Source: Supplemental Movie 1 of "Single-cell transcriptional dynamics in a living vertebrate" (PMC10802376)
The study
The authors bring MS2-MCP labelling of newly made RNA into living zebrafish embryos at the somite-forming stage, to measure transcription of the segmentation clock gene her1 in single cells.

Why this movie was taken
It is an initial time-lapse test on a laser-scanning confocal (Zeiss 880 with AiryScan). Transgenic embryos carry a her1-MS2 reporter, MCP-mNeonGreen driven by a ubiquitin promoter, and h2b-mScarlet. Red shows nuclei. Green is MCP-mNeonGreen: a diffuse background from unbound protein, plus small puncta where it gathers on nascent her1-MS2 RNA. Single panel, maximum intensity projection; the file opens with a text card. The text gives about 1 min per time point and a field of about 100×50×20 µm for these tests. Scale bar 10 µm; a clock in minutes is printed and reads 287.76 min at the end. The stage was repositioned by hand during filming, so sudden jumps of the whole image are not biological. The exact region of the embryo is not stated.

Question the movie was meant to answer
In a small confocal field filmed for hours, how do the nuclei move, and can individual cells and their green signal be followed?

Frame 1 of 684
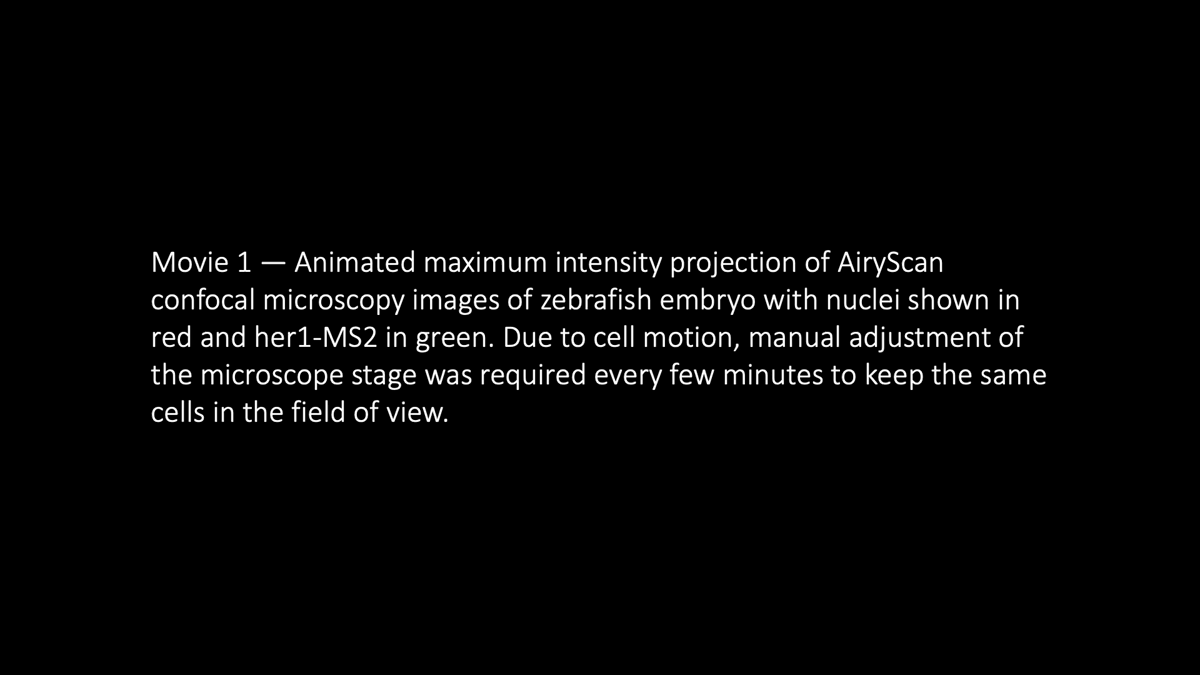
The system is the body axis of a zebrafish embryo at the stage when it segments into somites. In other work, presomitic mesoderm cells each run a segmentation clock with a period of roughly 30 minutes: her1 is transcribed, Her1 protein accumulates with a delay and represses her1, alongside Her7 acting with Hes6 (PMC3404119), and the proteins and RNAs decay until transcription restarts. Delta-Notch signalling keeps neighbours in step, and oscillations slow and stop as cells move anteriorly relative to the extending tailbud and join a somite (PMC11643631).

Here the reporter makes her1-MS2 RNA whose stem-loops bind MCP-mNeonGreen. Many nascent transcripts at one gene should gather enough MCP into a nuclear punctum to outshine the unbound pool, so a punctum reports active transcription and its loss reports a pause. H2B-mScarlet marks chromatin, giving each cell an identity to follow and making any mitosis visible. At about 288 minutes, the recording could span many cycles, if cells stay in view.

No cells are visible yet, so their transcriptional state is unknown. The opening card says only that cell motion forced stage corrections every few minutes, which suggests tissue movement, probably axis elongation plus local cell rearrangement, fast relative to this small field.

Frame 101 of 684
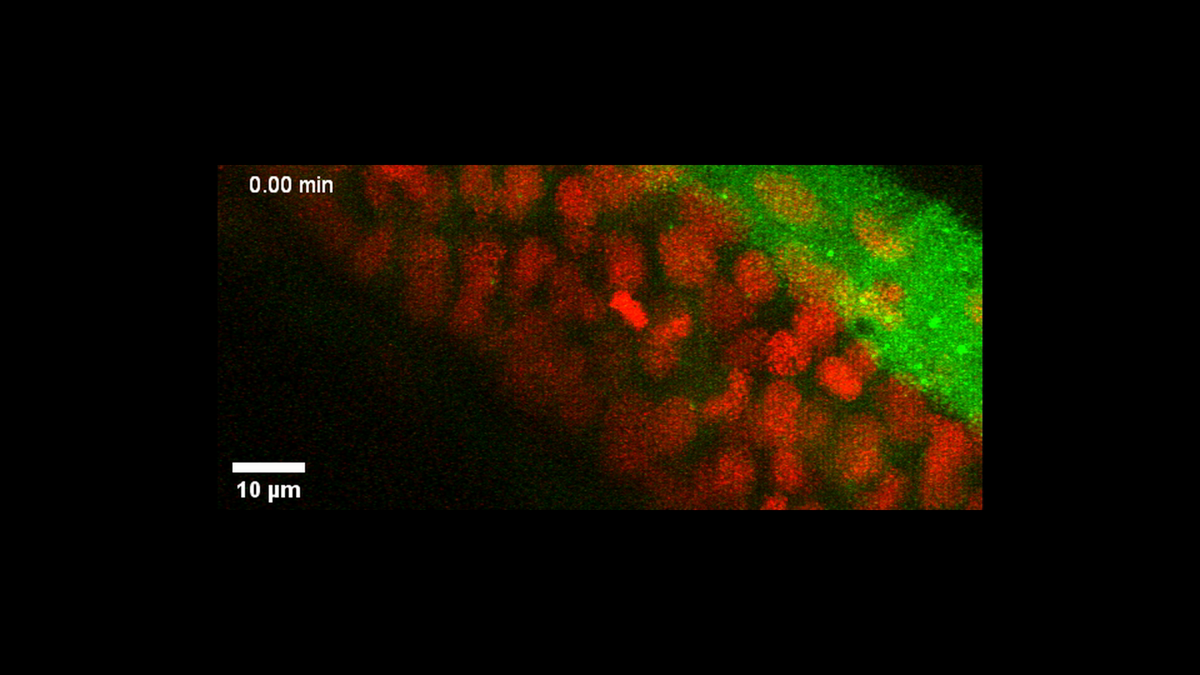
Tightly packed cells, probably presomitic mesoderm or a neighbouring axial tissue, fill most of the field at the clock's zero. One is dividing: its H2B has condensed into a compact, very bright bar about 7 µm long, a metaphase plate seen edge-on. Transcription is generally shut down in mitosis, so such a cell should briefly lose any her1 punctum whatever its clock phase.

MCP-mNeonGreen is very unequal between tissues. A strip along one embryo edge has abundant diffuse MCP and sparser, more widely spaced nuclei, which fits the covering skin (enveloping layer or epidermis), where the ubiquitin promoter may be especially active. Its brightest puncta lie largely outside visible nuclei, so they are more likely MCP aggregates or vesicles than her1 transcription sites. The inner cells hold little MCP and show only a few faint specks, none yet convincing as nascent her1 RNA. That could mean a clock trough, cells outside the oscillating domain, or too little MCP to detect transcription.

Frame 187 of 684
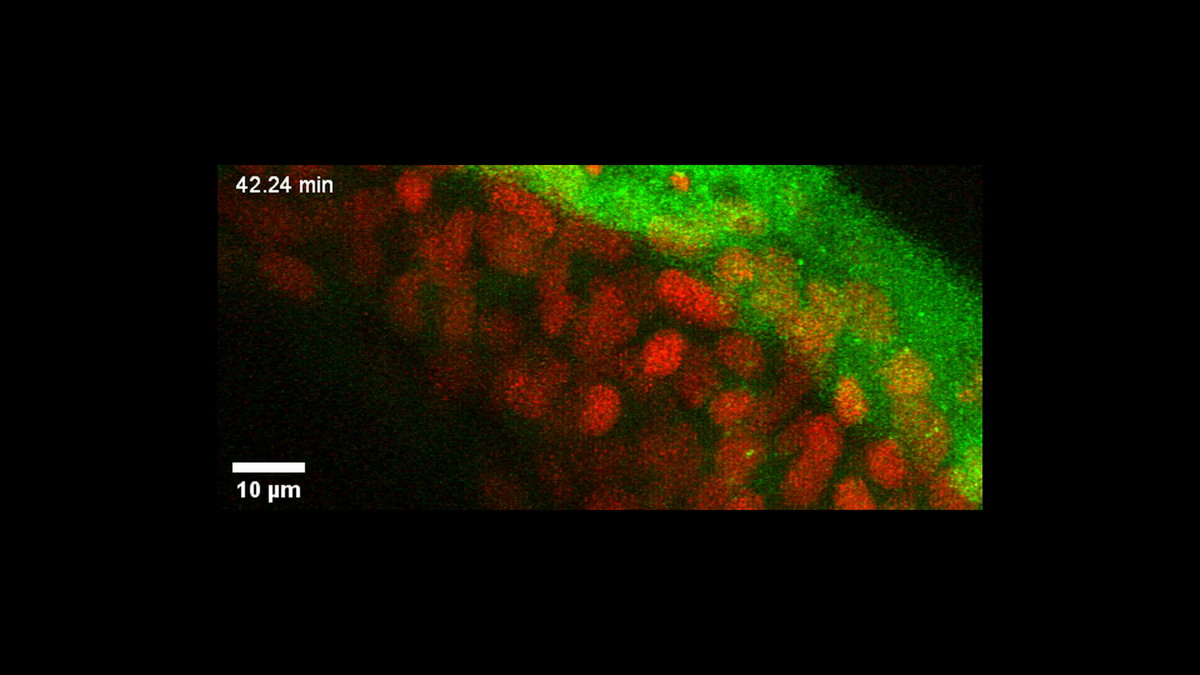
Several inner cells switch her1 on within minutes of each other: MCP here is sufficient to reveal nascent RNA, and at least some of these cells are in an oscillating domain, so presomitic mesoderm is now more likely. Two nearby nuclei, both without a spot at the start, gain puncta together at about 4 min, and a third, closer to the skin, follows at about 8 min. All pass their peak by about 14 min and little remains by 22. Onset and loss in followed nuclei imply that initiation rose and then fell and the finished transcripts left the gene, probably through Her1/Her7 repression.

The metaphase cell has probably divided. From about 2–3 min a second chromatin mass, roughly parallel to the plate, is visible on its deep side, and by about 13 min two rounded, H2B-bright nuclei lie 9–10 µm apart. The original mass hardly moves, so the second could also be another cell coming into the sampled depth. One of this pair carries a clear punctum from about 24 to 37 min, so transcription can resume within half an hour of metaphase; the other shows at most flickers.

From about 37 min a deeper nucleus fires and is still on at 42.2. If it is one of the early pair, a gap of about 33 min between onsets would fit one clock cycle, but rearrangement and stage shifts leave its identity uncertain.

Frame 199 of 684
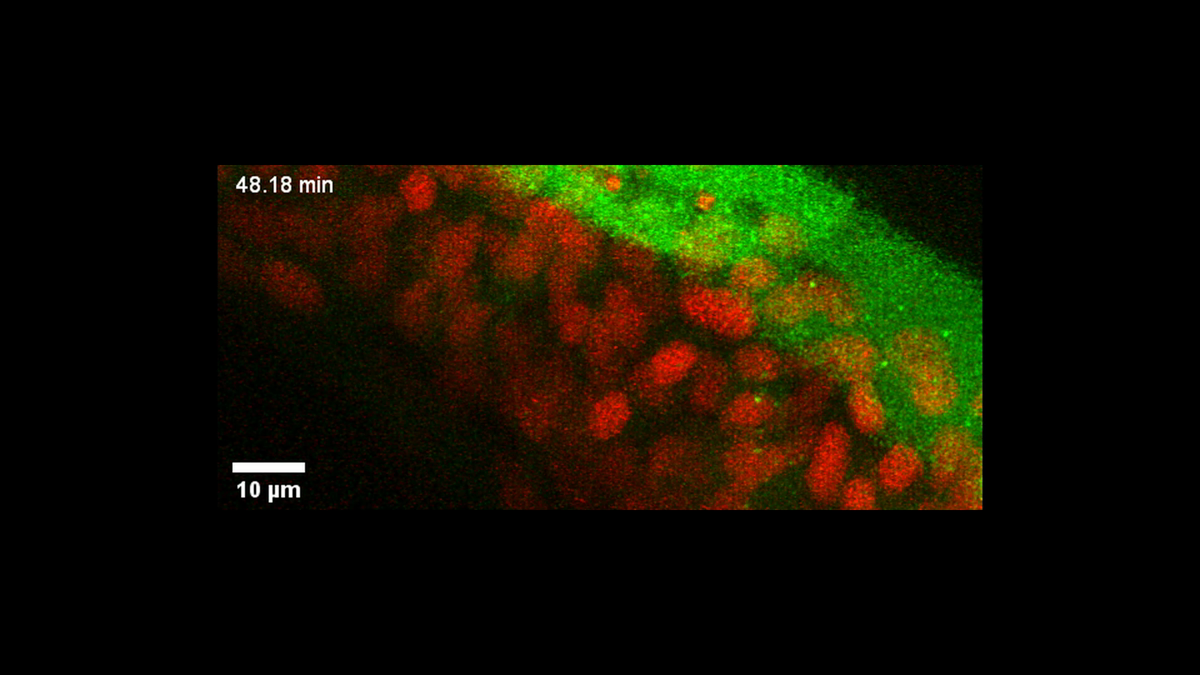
Neighbouring cells are firing her1 at nearly the same time, but each on its own schedule. The deeper nucleus that was on at 42.2 min keeps its MCP punctum for about five minutes, and the punctum is clearly weaker by 48.2 min. The nucleus next to it starts with almost no signal, flickers faintly from 43.6 min, and holds a bright punctum by 47.5–48.2 min. A third, closer to the skin, carries only a weak, fluctuating spot. Overlapping activity with staggered peaks fits a shared clock phase, probably kept aligned by Delta-Notch, with noisy initiation at individual genes. Small depth shifts could exaggerate the dimming, and three cells cannot establish synchrony.

The tissue also shears: nuclei beside the MCP-rich layer move about 4 µm in six minutes, deeper ones only about 1.5–2.5 µm. A stage shift alone would move all equally, so cells are probably sliding past one another, although the three active nuclei remain neighbours and can be followed.

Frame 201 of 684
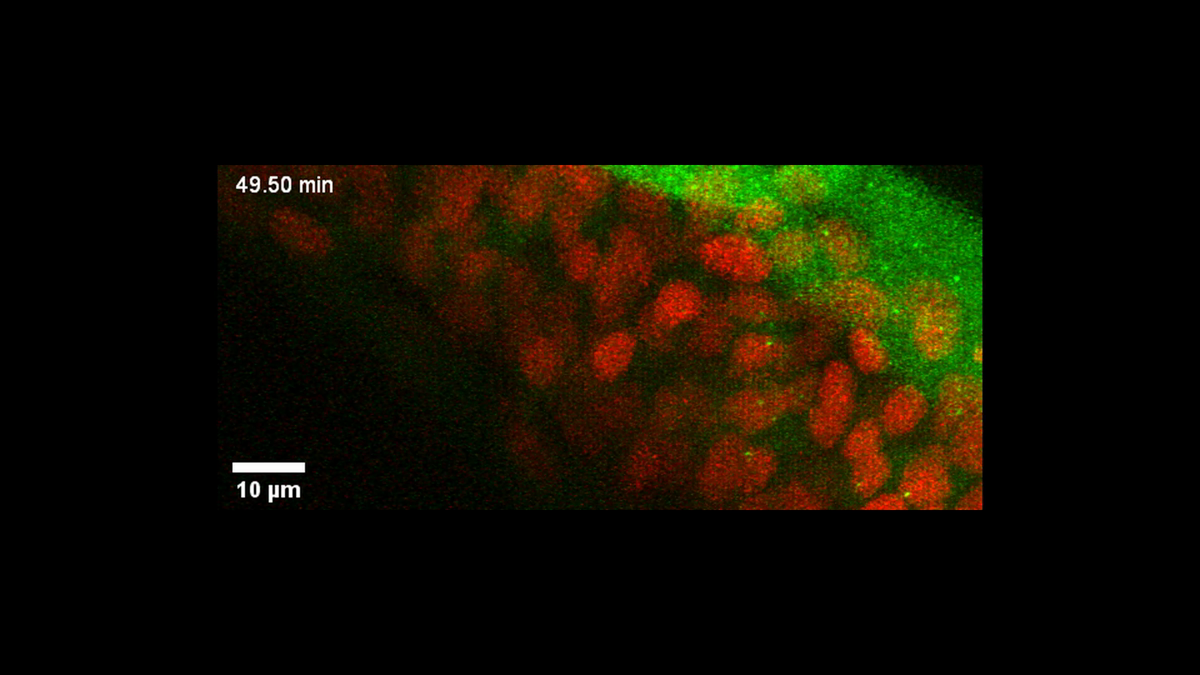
The her1-active cells carry on transcribing through a stage correction that moves almost every nucleus together by about 8 µm, so this jump is not tissue flow. The nucleus that fired by 47.5–48.2 min still holds its MCP punctum at 49.5 min, and its deeper neighbour keeps a smaller one. Nascent transcripts are therefore still engaged at these genes, with no clear switch on or off in 1.3 min.

The correction also brings in deeper cells, and at least two of their nuclei, some 20 µm apart, contain puncta. They were out of view before, so these are not onsets, but they show that her1 activity extends beyond the first small group. That fits a locally shared clock phase, though many nuclei between them lack a spot.

A few nuclei near the MCP-rich layer shift 1–2 µm further along it than deeper nuclei, consistent with continued shear. Some H2B signals also brighten, suggesting a change in sampled depth, so small punctum differences should not be read as transcriptional change.

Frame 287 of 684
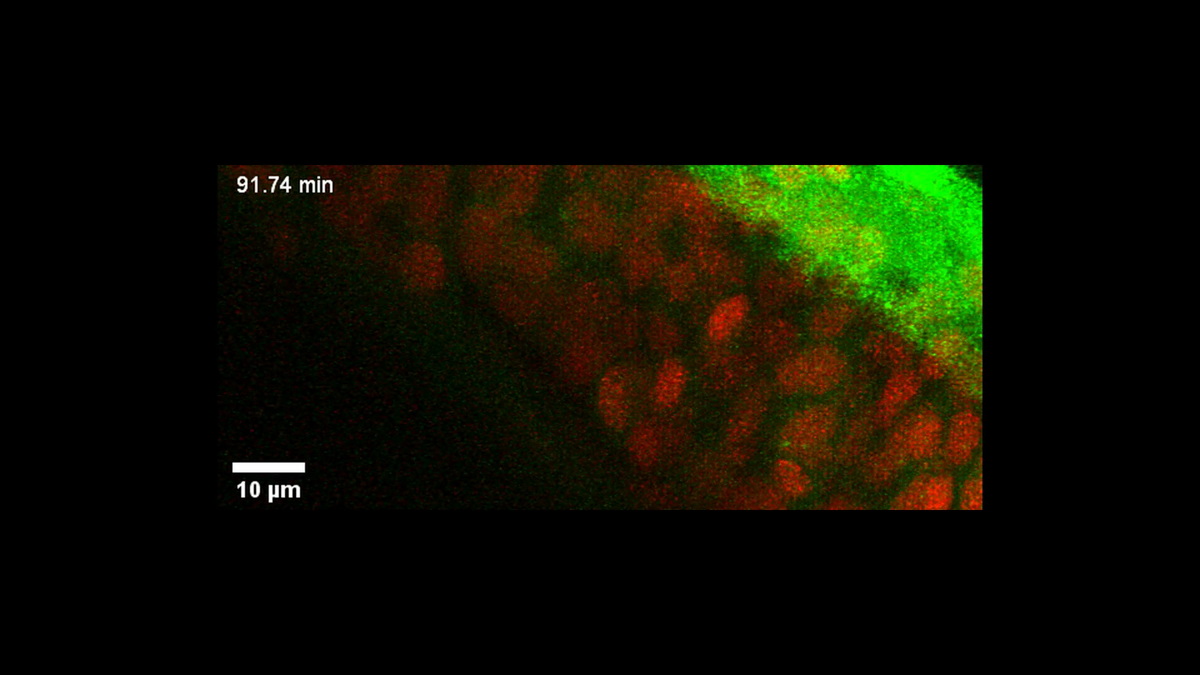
The her1-active group switches off within minutes, one cell after another. The deeper of the two neighbours has lost its MCP punctum by about 52 min; the other weakens from about 51 min, is faint by 56.1 and gone by about 59, which fits Her1/Her7 repression ending the burst. Other inner cells, farther along the tissue and away from this group, then fire: spots appear at 63–77 min, clearest at 71–77 min. Transcription is therefore still detectable, and the stagger could reflect a phase gradient, though a few cells cannot establish a wave.

No strong second burst appears in the first group by 91.7 min, only a faint spot at one nearby nucleus. The clock may be slowing there, or a brief burst, bleaching or depth change may have hidden it.

Shear is now stronger. One large nucleus under the skin, probably the same cell throughout, advances about 22 µm past deeper cells between 49.5 and 68 min, a little over 1 µm/min. The two deeper H2B-bright nuclei, the probable daughters of the early division, stay 12–15 µm apart. One shows a faint spot at about 51–56 min and the other a single bright flash at 61 min, followed by more than 30 min without a convincing punctum. Neighbourhoods thus persist within the deep tissue while cells near the skin slide by.

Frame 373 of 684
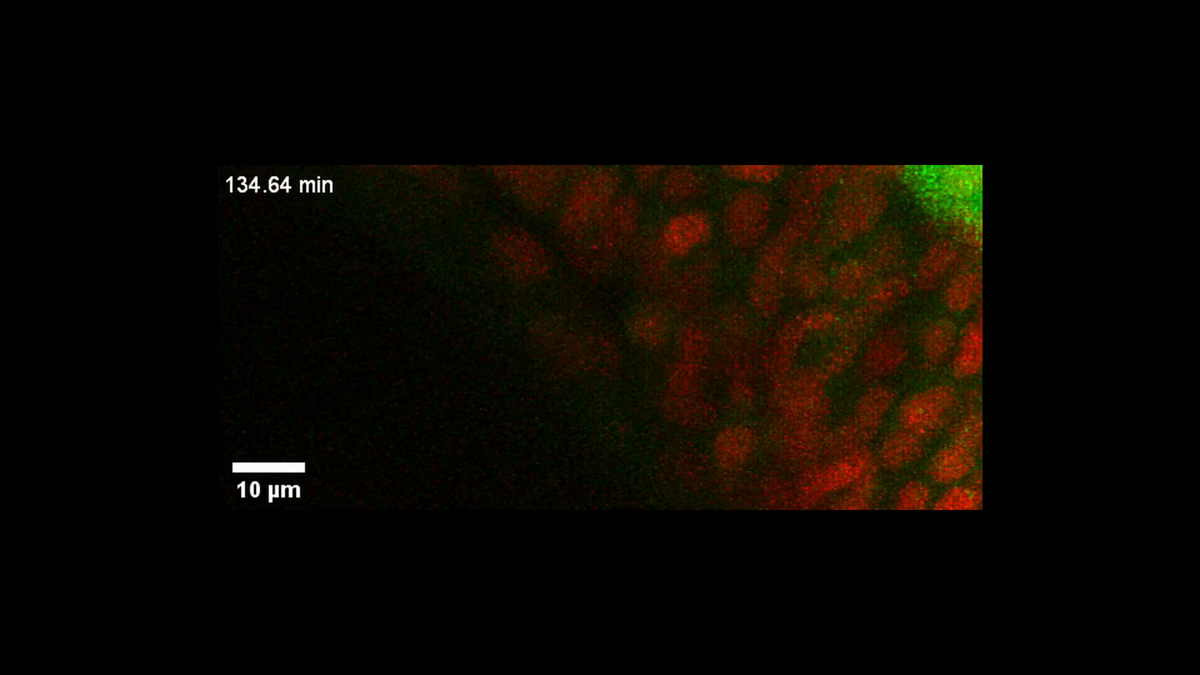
The her1-active cells fire in a staggered but overlapping set of bursts. Two cells near the edge of view carry MCP puncta from about 92 to 110 min. A cell just beneath the skin comes on at about 106 min and remains on to about 121, and a deeper cell holds a compact punctum from about 116 to 127. Most tellingly, the two H2B-bright deep nuclei, probably daughters of the early division, fire together after more than 30 min of silence: one flickers from 104 min, both hold a punctum by 113 min, and they fade at about 123 and 129 min. No strong punctum remains in this group at 134.6 min.

Overlap within about 20 min fits a shared clock phase, probably kept by Delta-Notch, with each cell on its own schedule; sisters may also inherit a common phase. One daughter's earlier clear burst was centred near 30 min, some 85 min before, which is longer than one usual cycle. Intervening bursts were probably weak, skipped or hidden by depth, because H2B signal also falls across the field.

The tissue has stopped shearing noticeably. The daughters remain about 13–16 µm apart, and a bright nucleus nearer the skin shifts only about 4 µm relative to them after 99 min. Skin and deep cells instead travel together by roughly 15 µm, probably embryo drift, axis movement or stage correction. The earlier sliding therefore looks episodic or confined to some cells, and neighbourhoods now hold.

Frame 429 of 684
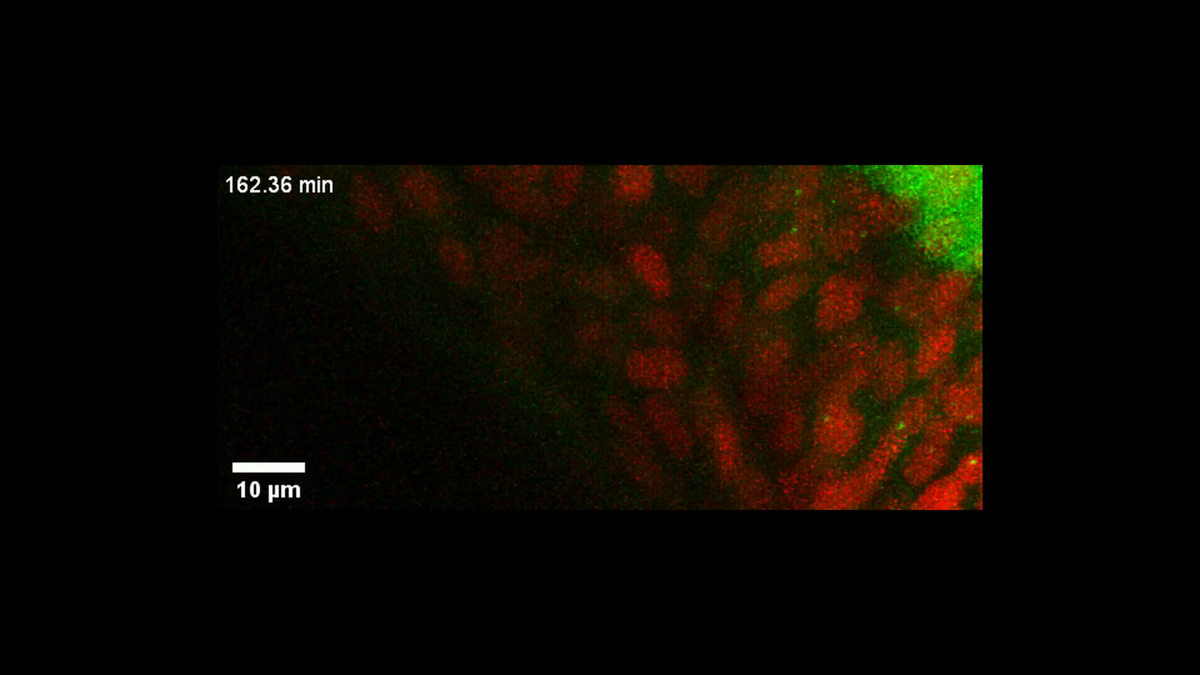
The cells under the skin and those deeper along the same side enter a shared her1 burst, the strongest since the first group fired. One nucleus just beneath the skin has no clear MCP punctum at 134.6 min, gains a small one by 136.6–138.6, and remains on to about 152 min, a genuine onset in a followed cell. Deeper cells join from 138.6–148.5 min, and puncta are most numerous and bright from about 152 to 158 min. By 158.4 min, fainter spots persist farther along the skin, and by 162.4 min most deeper puncta have weakened. Rise and decline over about 25 min fit one clock pulse, probably Delta-Notch-aligned and ended by Her1/Her7 repression.

The pulse is not universal. The probable daughter cell still in view, deeper and away from this group, shows no sustained burst throughout, having fired at about 111–128 min, so cells at different places are in different phases.

Cells entering from the field's edge inflate the count, however, and brighter H2B after 152.5 min suggests changed depth, so the brightest spot's disappearance need not mean shutdown.

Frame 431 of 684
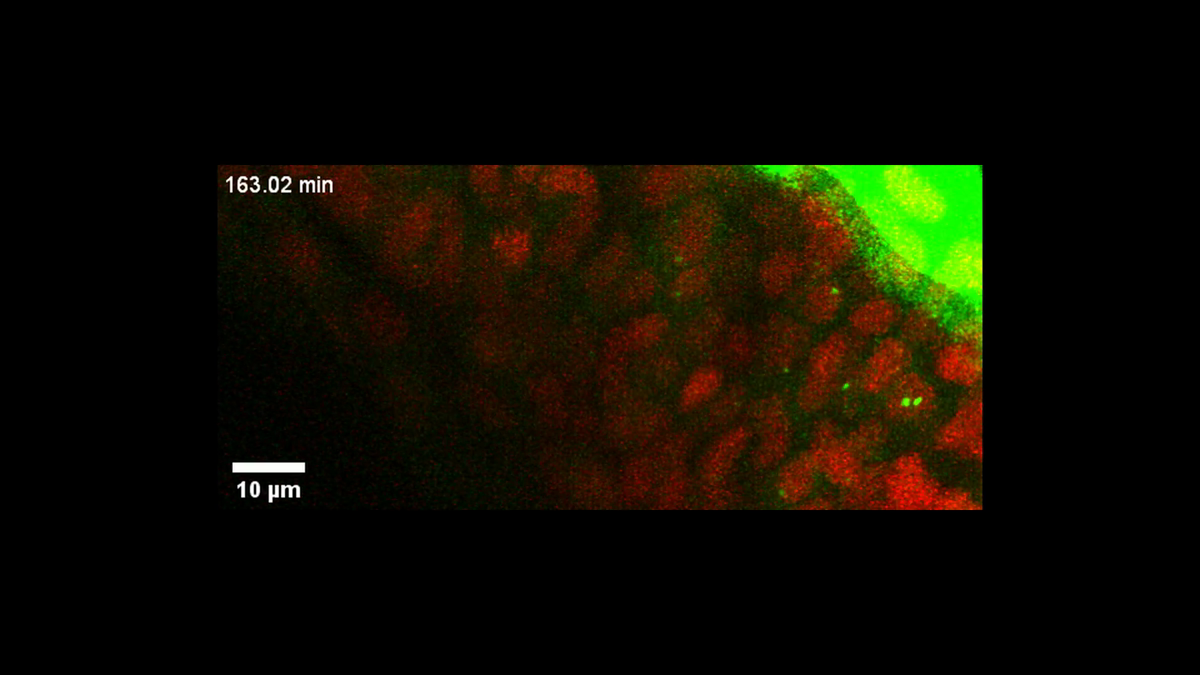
Some her1-expressing cells are still transcribing at 163.0 min, so the fading I read at 162.4 min as the pulse ending was not a tissue-wide shutdown. One nucleus a few cells beneath the skin now holds two strong MCP puncta about 1.5–2 µm apart, and several neighbours carry single, weaker ones. The pair could be two reporter copies firing together in one nucleus, which would fit a shared Her1/Her7 level acting on both, or sister loci after replication. Two nuclei overlapping in projection are not excluded.

The doubly active cell was outside the view before, so this is not a demonstrable onset. In 40 seconds the whole pattern shifts by about 19 µm, which is a stage correction. A bright deep nucleus and a few weak puncta recur in the same arrangement, so those genes have simply stayed on, but many nuclei between them differ, which means the focal depth changed too and most earlier cells cannot be matched with confidence.

The skin layer's MCP jump is likewise far too fast for new protein synthesis. It is probably sampled more fully now, revealing large, well-spaced H2B nuclei that confirm it is cellular.

